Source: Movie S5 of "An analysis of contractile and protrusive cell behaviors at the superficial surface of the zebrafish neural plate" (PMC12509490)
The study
The authors use fast, high-resolution live confocal imaging of zebrafish embryos to study cells at the superficial surface of the neural plate, in the future hindbrain, at the stage when the plate narrows toward the midline and internalizes to form the neural keel.

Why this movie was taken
When every cell carries an actin reporter, it is hard to tell which cell a signal belongs to, so only scattered cells were labelled. Magenta is utrCH-RFP (utrophin-RFP), which binds actin, here in two adjacent neural plate cells. Green is Cdh2-GFP, a cell-cell adhesion protein, from a transgenic background; no mutation or drug is stated. Single panel, dorsal view, about 11.5 h post-fertilization. Anterior is up, medial is right. Frames are 7 s apart; 60 frames, so about 7 min if all were kept. No clock is printed. Scale bar 10 µm.

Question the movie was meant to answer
How is actin arranged at the superficial surface of individual neural plate cells, and how does it change over time relative to the cell outlines and tissue axes?

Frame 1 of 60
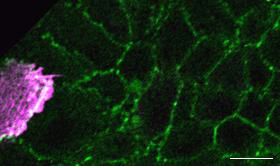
The superficial neural plate cells form a sheet joined by Cdh2 (N-cadherin), whose complexes couple to each cell's actin cortex through catenins. As the plate narrows toward the midline and internalizes, the cells must exchange neighbours, move and shrink their exposed surfaces without losing contact. Actin can drive this in two ways: myosin-powered contraction of cortical networks, or polymerization that pushes out protrusions. Utrophin-RFP reports filamentous actin but not myosin or force, and labelling only scattered cells lets the authors assign each actin structure to its owner.

At this moment the sheet is connected, with Cdh2 outlining unlabelled cells roughly 10 µm across in an uneven, punctate way, as expected for adhesion complexes gathered in clusters. The labelled actin lies at the lateral side of the field, and the border between the two expressing cells is not obvious. Their actin is strongest along the medial margin, which is scalloped and sends a thin, filopodium-like spike about 2–3 µm toward the midline; farther in lies a dimmer, finely striated meshwork. A band where actin and Cdh2 seem to overlap sits just inside this margin, so actin probably extends past the junction over the neighbour. Whether the edge is advancing cannot be judged from one frame.

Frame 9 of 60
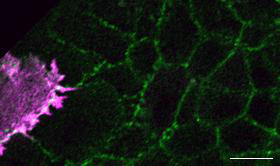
Over about 56 s the labelled cell remodels its medial edge by breaking a broad actin-rich sheet into separate spikes and tufts, rather than advancing steadily. The first spike disappears early and the rim becomes jagged. Near the anterior end, a new spike then pushes its tip roughly 2–3 µm medially within about 14 s, while the sheet around its base thins and withdraws. Farther posterior, a stretch that had been nearly bare along the Cdh2-rich border sprouts tufts late on. This pace and shape fit filopodial actin polymerization alongside local retraction or disassembly, though neither is measured directly.

The two clearest projections now point toward the ends of Cdh2-lined borders between unlabelled neighbours. They may be probing or attaching near vertices where several cells meet, but contact and pulling are not shown. The surrounding Cdh2 network stays connected as it shifts slightly medially, compatible with convergence or specimen drift.

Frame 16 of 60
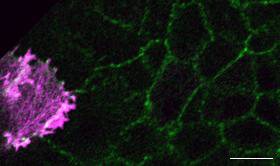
The labelled cell swaps filopodium-like spikes for a thick, lobed actin rim. The anterior spike lengthens to about 6 µm over the first 14 s, then shortens to a stub by about 42 s, so it lasts just under a minute in all; the posterior one is gone within about 28 s. Cdh2 is concentrated at the anterior spike's base and continues along its shaft, so it probably runs along the border between two unlabelled neighbours. Between the two spikes, a lobe splits into short spikes that give way to broad, actin-rich protrusions. This fits bundled actin disassembling or being drawn back while branched, lamella-like assembly takes over, although local contraction could also concentrate filaments at the rim.

Nearer the anterior-lateral side, a separate actin patch builds and sends spikes anteriorly. It may mark where the two labelled cells meet, though no clear border is resolved yet, and it shows that protrusions are not only medial.

The neighbours' Cdh2 borders are not visibly dragged toward the shortening spike, so pulling gains no support. The labelled margin moves medially about 2 µm, but the nearby sheet moves as far, so little of this is independent advance.

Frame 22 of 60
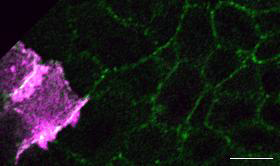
The two labelled cells draw their ragged margins into straighter, junction-aligned actin edges over about 42 s, suggesting that cortical tension now shapes their outlines more than outward protrusion does. Along the posterior cell's medial margin, short spikes merge into a ruffled sheet reaching 2–3 µm beyond a straight line rich in actin and Cdh2, then the sheet shrinks and leaves the line prominent. This supports actin extending past the junction over the neighbour. The corner sharpens where it meets a Cdh2 border, while the adjacent anterior-medial edge turns concave, as expected if a vertex anchors tensed cortex. Myosin contraction could do this, but neither myosin nor force is reported.

The border between the labelled cells, previously unclear, now resolves as a straight line. A first actin patch near its lateral end clears by about 21–28 s, and a broader one spreads along the line in the last 14 s; either cell could own it. At the border's anterior-medial end, spikes up to about 4 µm long point anteriorly, then shorten.

The corner moves about 3.5 µm medially while the nearby sheet moves about 1.8 µm. Roughly half is therefore shared; the rest may be the corner being reshaped.

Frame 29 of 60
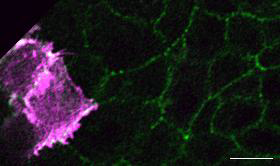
The labelled cells assemble and dismantle actin at their shared border within about 49 s. The broad patch beside it first fills the border, then separates toward both ends. One part gathers at the anterior-medial end and the other runs down the posterior cell's lateral margin, leaving a thin junctional line largely bare by about 28 s. A new patch then builds mid-border over the last 14 s. Both patches lie on the posterior side of the Cdh2 line, and as the first clears, short spikes point across the posterior cell. This favours the anterior cell as owner, reaching over its neighbour as the posterior cell does at its own medial margin, though a cortical pulse in the posterior cell could also form the patches.

At the border's anterior-medial end, actin gathers into a tuft of spikes, one reaching about 4 µm medially. The posterior-medial margin switches from sheet to spikes and back to a thick, scalloped rim. Meanwhile the posterior cell's anterior-medial edge smooths into a concave arc, consistent with a tensed cortex; tension remains unmeasured.

The labelled corner shifts about 2 µm medially, the nearby sheet about 1.6 µm and the most medial cells about 1.2 µm. This graded movement fits convergence better than uniform drift.

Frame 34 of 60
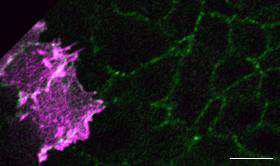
The posterior cell dismantles actin along its lateral and shared margins while junctional actin persists, consistent with a short-lived apical network turning over above a more stable junctional cortex. The broad patch at the shared border fragments within 7 s and is mostly gone by 14 s, exposing the thin junctional line, and actin then re-thickens along that line's anterior-medial part. The lateral rim also breaks into isolated tufts lying beyond the cell's lateral actin line, probably over an unlabelled neighbour, although the Cdh2 border there is too faint to be sure.

At the border's anterior-medial end, actin first rounds into a lobe, then within 7–14 s sprouts radiating spikes, the longest about 3–4 µm. This suggests a branched network giving rise to filopodial bundles, the reverse of the earlier switch. The posterior-medial rim again cycles through spikes to a thick edge, whereas the concave anterior-medial edge stays thin and smooth, so protrusion is local to particular edges. On the anterior cell's anterior-lateral side, a line of actin and Cdh2 separates it from a further labelled profile, so at least three labelled cells now seem to be in view.

The labelled corner moves about 1–2 µm medially, the surrounding sheet about 1.3 µm and the most medial cells about 0.7 µm, again as expected of convergence.

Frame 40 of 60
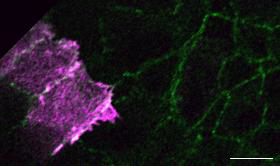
The posterior cell's actin shifts from a ruffled rim to a straight junctional band, with protrusions overhanging its medial corner. Near that corner, actin swells into a rounded lobe within 7 s, then spreads over the next 7–14 s into a spiky sheet, again suggesting a branched network giving rise to bundles. A second rounded lobe appears briefly farther posterior; either could be a bleb regaining cortex. By the end the posterior-medial line is bright and straight, with short teeth and a triangular sheet still extending over the neighbour, as expected if a junctional cortex persists beneath transient overlap.

The shared border repeats its cycle: a thin line, a patch building over about 14 s, then a beaded line. The posterior cell also sends a thin spike laterally, away from the midline; it reaches several micrometres at about 28 s and has collapsed by the end. The anterior cell's spikes collapse into a blunt edge.

The cell's anterior-medial corner moves roughly 4 µm medially, more than the Cdh2 vertex ahead of it. The border between them shortens from about 6 to 4 µm, which favours local junction shrinkage over simple drift, though its faint Cdh2 makes this tentative.

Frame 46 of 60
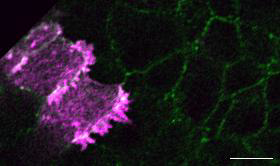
The labelled cells spread protrusive activity along their borders, as if a zone of actin assembly were travelling rather than switching on everywhere at once. At the shared border, actin builds at the anterior-medial end within 7–14 s, then shifts about 8 µm laterally over roughly 30 s, about 0.25 µm/s, while the medial part thins. Midway, spikes radiate to both sides of the Cdh2 line; by the end the teeth lie on its posterior side, which again favours the anterior cell as main owner. A self-propagating cycle of actin nucleation and disassembly could do this, though its regulators are unlabelled.

The anterior cell also builds a broad actin rim along its medial edge, beyond its Cdh2 line, and a bright patch forms on its border with the third labelled profile. The posterior cell's ruffling spreads from its medial corner along the posterior-medial margin, ending as spiky tufts outside a persistent junctional line. Its lateral side briefly extends spikes over an unlabelled neighbour, gone by about 35 s, so overlap is not directed only toward the midline.

The smooth, concave anterior-medial edge persists. Its corner moves about 2 µm medially and the gap to the Cdh2 vertex ahead falls from about 4 to 3 µm, extending the shrinkage; no neighbour exchange is completed.

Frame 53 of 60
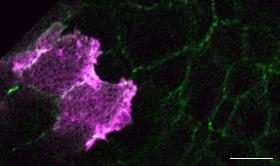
The labelled cells begin another actin cycle at their shared border, again from its anterior-medial end, which supports repeated local initiation near the multicellular vertex. The lateral patch dismantles within about 14–21 s to leave a thin line rich in actin and Cdh2. Actin then thickens at the medial end over the last 14–28 s, becoming a broad wedge while the lateral part stays thin. The wedge joins the anterior cell's actin-rich medial rim and spills over the posterior side of the Cdh2 line. Nucleation triggered at the vertex could explain this, as could myosin gathering filaments there; neither regulator is labelled. The border with the third labelled profile keeps a bright, changing actin patch too, so such activity is not unique to one junction.

Along the posterior-medial margin, the posterior cell turns spiky tufts into a broader, smoother sheet reaching beyond the junction, with a thin actin line behind it running parallel to that edge. The previously smooth concave edge also gains a brighter actin band near its medial corner, then small tufts, so it is less quiescent than it first appeared.

The corner and the Cdh2 vertex ahead both move about 2 µm medially, and the gap between them stays near 3 µm. The proposed shrinkage therefore pauses rather than continuing steadily.

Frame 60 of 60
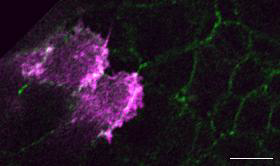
The labelled cells restart actin assembly at their shared border, while the posterior cell's junction with the vertex ahead first lengthens and then shortens. The wedge at the border's medial end collapses within about 14 s to a thin junctional line, with one short spike left over the posterior cell, rather than travelling. A new patch then starts at the same end and spreads laterally over roughly 20 s, with teeth on the posterior side of the Cdh2 line. Repeated initiation near the vertex is therefore better supported than a wave that always propagates.

The gap between the posterior cell's corner and the Cdh2 vertex widens from about 3 µm to 3.5–4 µm within 14 s, then falls to about 2 µm by the end, with a short Cdh2 link still visible and no neighbour exchange. This junction shrinks with setbacks, so shortening is not locked in at each step. The concave anterior-medial edge becomes shallower and scalloped, though hardly shorter, perhaps as tension eases or protrusions cover it.

The posterior-medial sheet gives way to a bright junctional band beneath a lobed fringe. The anterior cell extends a filopodium-like spike anteriorly, reaching about 5 µm over about 20 s, so protrusions are not exclusively medial.

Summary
Superficial neural plate cells stay joined through Cdh2 junctions while their surface actin turns over far faster than their outlines change. Between 0 and about 1.8 min, the labelled margin alternates between filopodium-like spikes and lobed, probably branched, actin sheets. By about 2.5 min, straight junctional actin lines are visible, with short-lived protrusions extending past them over neighbours. At the border between the two main labelled cells, actin patches build and clear repeatedly from about 1.9 min to the end (6.9 min), leaving a thin junctional line. Early patches fill much of the border; from about 4.6 min, new ones usually start at its anterior-medial end, and one travels about 8 µm laterally by 5.3 min.

The whole sheet moves medially, faster laterally (about 2.2 µm/min) than near the midline (about 1.3 µm/min), which suggests convergence rather than uniform drift. The junction from the posterior cell's corner to the vertex ahead shortens from about 7 µm at 2.5 min to about 2 µm at the end, but with pauses and one re-lengthening, and no neighbour exchange completes. The posterior cell's exposed area shows no large, sudden reduction. Earlier work found that surface constriction is mainly a behaviour of medial plate cells and that neural plate internalization needs myosin-II [PMC6372647]; neither myosin nor tension was reported here.

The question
The movie answers this partly. Each labelled cell has three actin populations: a dim mesh across its exposed surface (frames 1 and 16), a persistent band coinciding with Cdh2, and fringes extending beyond the Cdh2 line over neighbours (frames 4, 19, 46 and 60). Fringes and patches change within 7–30 s, whereas the junctional line persists beneath them. The main fringes lie on the posterior-medial sides of both cells, while the posterior cell's concave anterior-medial edge stays sparse until late. Protrusions also point laterally (frames 38 and 43) and anteriorly (frames 17 and 60), so the bias is not absolute. A third labelled profile beside the anterior cell, partly cropped, is separated by a similar line with its own patch. With so few cells, the movie cannot establish a tissue-wide polarity or show whether actin drives shrinkage.

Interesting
First, actin assembly at the shared border restarts near a multicellular vertex. The vertex may recruit nucleators or concentrate tension. Confidence is moderate for the later cycles and low for the cause. Imaging Arp2/3, formin or RhoA reporters, with acute inhibition, would test it.

Second, the shared-border protrusions seem to belong to the anterior cell, because most of their actin lies on the posterior side of the Cdh2 line. They resemble the 1–5 µm, Arp2/3-driven lamellipodia that overlap neighbours and renew cadherin contacts in endothelium [PMC7815704], so they might maintain adhesion here or help cells crawl over one another. Confidence is moderate, because both cells carry the same label. Two differently coloured actin reporters with membrane markers and z-sections would settle ownership. In this study's cdh2-mutant movie, labelled cells still make spikes, several pointing laterally, so Cdh2 may matter more for direction than for making protrusions; that needs counting in many cells.

Third, the posterior cell approaches the vertex ahead unevenly: the gap falls from about 6 to 4 µm around 4–4.5 min, holds near 3 µm from about 5.3 to 6 min, reopens to 3.5–4 µm, then closes to about 2 µm. This could reflect pulsed contraction with an imperfect ratchet, or fluctuating pull from neighbours. Confidence is low to moderate, since one junction was followed and overhanging actin can hide its end. Tracking many junctions with a myosin reporter, then laser-cutting or inhibiting myosin, would test this.

